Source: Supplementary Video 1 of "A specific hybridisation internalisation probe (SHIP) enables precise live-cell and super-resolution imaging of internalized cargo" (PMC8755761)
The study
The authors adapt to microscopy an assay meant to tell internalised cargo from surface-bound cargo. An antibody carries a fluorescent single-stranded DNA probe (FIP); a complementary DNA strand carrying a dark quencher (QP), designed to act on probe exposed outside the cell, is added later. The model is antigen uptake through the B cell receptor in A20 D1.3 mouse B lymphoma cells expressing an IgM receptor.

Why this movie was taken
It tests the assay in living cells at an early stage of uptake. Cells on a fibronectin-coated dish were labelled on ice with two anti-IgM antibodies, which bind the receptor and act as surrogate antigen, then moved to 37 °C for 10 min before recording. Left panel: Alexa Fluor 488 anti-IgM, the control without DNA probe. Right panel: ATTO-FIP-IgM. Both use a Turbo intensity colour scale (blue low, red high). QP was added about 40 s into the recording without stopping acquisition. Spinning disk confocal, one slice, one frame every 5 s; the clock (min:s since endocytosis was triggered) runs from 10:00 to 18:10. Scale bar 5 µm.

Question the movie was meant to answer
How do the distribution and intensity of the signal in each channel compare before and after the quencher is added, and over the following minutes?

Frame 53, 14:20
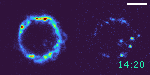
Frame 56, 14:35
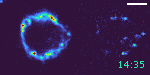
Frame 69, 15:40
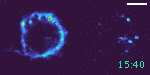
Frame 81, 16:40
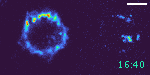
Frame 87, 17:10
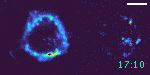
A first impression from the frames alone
Quench-protected receptor sits in a ruffle and rides at the protrusion tip. Seen: from about frame 51 a FIP punctum lies in the faint ruffle outside the main rim. It reaches the tip of the protrusion (frames 56-59) and is still visible at the rim after retraction (frames 62-71). Flank-rim FIP continues, splitting into smaller spots by the end, though identity over the whole interval is not certain. Expected: the most exposed membrane should quench first. Inference: the ruffle carries a closed vesicle, a very tight pocket or a crowded cluster that excludes QP. It could be an endosome delivered outward or nascent uptake at the leading membrane.

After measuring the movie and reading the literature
Protected antigen spot rides a B-cell protrusion
In one cell, after a dye-killing strand was added, one small spot of antigen label stayed bright while riding out to the tip of a brief protrusion and back, most simply because it sat in a closed vesicle just under the membrane.

What the spot is was not tested: this is one optical slice with no endosome marker, no membrane dye and no second quencher dose. What can be said rests on one spot, in one protrusion of one cell, with one comparable event in the only other movie that allows the test.

The receptor label does ride the protrusion. Three and a half minutes after the quencher, a small ATTO-FIP spot appeared in a faint fold on the right flank, 1.0 and 1.5 um outside the bright rim in frames 53 and 54. It moved outward with the flank, 2.4 um in all, sat at the tip in frames 56-59, and came back with the edge. It was found in 25 of 25 frames, 51-75, well above background.

The reader expected exposed membrane to quench first. It does: rim FIP relative to AF488 fell from 2.38 to 0.09 within three frames. The spot kept a median 0.45 of the unquenched ratio for two minutes, ranging from 0.24 to 0.73. It is therefore unlikely to be freely exposed receptor. Very bright surface clusters do keep some signal in both movies, but this spot lies where surface label is modest.

The simplest reading is a closed antigen vesicle just beneath the membrane, carried by the edge. AF488 is enriched with it at the tip in frames 56-59, as a shared vesicle predicts, but in 16 of 25 frames AF488 there is below the neighbouring rim. A tight open pit is not excluded. Rim-associated spots are common in this cell, about four per frame, so one being carried is unsurprising. Protrusions do not generally carry one: in Movie 2, spots outside the rim appear in only 9 of 38 frames although blebs are frequent.

A bright spot travelled from the interior to the rim just before (frames 47-50), and the tip spot was first tracked beside it, but a split cannot be shown. Beyond frame 75 the flank label looks paired or elongated but cannot be assigned to the same object.

The paper states that quenching unveils numerous endosomes close to the plasma membrane and shows peripheral Rab5/Rab7-positive antigen spots. Its figure of this cell stops at 12:25, and its text does not discuss protrusions. Peripheral antigen vesicles in B cells are also described elsewhere. What is left as new is one vesicle-like spot followed out and back with an edge: sound, but a modest new instance of a known kind.

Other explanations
1) Tight but still connected pit or fold that excludes QP, about 18%. FOR: the spot coincides with the rim in 56-69. AGAINST: a median 0.45 of the unquenched FIP/AF persists for minutes. Not excluded.
2) Crowded surface cluster resisting QP, about 7%. FOR: in the main movie residual FIP rises with AF (median 0.9 at AF 20-40; 17 at AF 170-256), and in Movie 2 the brightest bin also keeps signal (median 11). AGAINST: the spot sits where AF is only 12-59; at AF 40-80 only 3% of pixels reach FIP 30, including vesicles.
3) Noise, misregistration, colour scale, or a wholly unrelated body above or below the ruffle, about 5%. The first three are rejected. A different depth is possible in one slice, but the spot follows the tip out and back over 2 um.
Sub-case of the vesicle reading: outward delivery of an endosome. A bright spot moves from inside (x 50) to the rim (x 56) in frames 47-50, and the tip spot is first tracked beside it at 51. A split cannot be shown and no signal loss marks fusion.

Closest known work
Nearest, opened: PMC8755761 (source). Same: protected antigen vesicles near the B-cell membrane, same cells and probe. Left as new: one such spot followed out and back with a protrusion.
PMC9468668 (opened at passages): in B cells antigen vesicles, some with Vti1b, lie in the periphery; it cites Hernández-Pérez 2020 (J Cell Sci; not opened) for peripheral Rab7+ antigen compartments soon after uptake. Differs: no protrusion event in the passages read.
PMC8419706 (opened at passages): endophilin A2 spots meet BCR clusters at synapses, clathrin-independent uptake. Differs: flat contact, no ruffle in those passages.
PMC2925818 (opened at passages): SNAREs needed for lamellipodia and ruffles, Rab4/Rab11 integrin traffic in CHO/HeLa. Differs: other cells and cargo.
PMC5469940 (abstract only): MYO6 holds APPL1/RAB5 endosomes at cortical actin; other cells.
PMC7319585 (abstract only): FEME review, a possible uptake route, untested here.

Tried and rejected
Automatic nearest-maximum linking jumped to the brighter inner spot at frame 53 and lost the track, so its frame 53-56 rows were discarded and subpixel maxima linked by hand. A first detector for spots outside the rim found none, missing even the known case, so its null was void. A radial version recovered frames 51 and 53-55 and was applied to Movie 2; in the main movie it also gave 7 isolated or other-site hits (33, 44, 79-82, 91), so single-frame hits under about 0.85 um are weak evidence. AF excess over neighbours was tried as a measure of vesicle content, but is negative in 16 of 25 frames because rim brightness varies, so it supports a shared compartment only in 56-59.

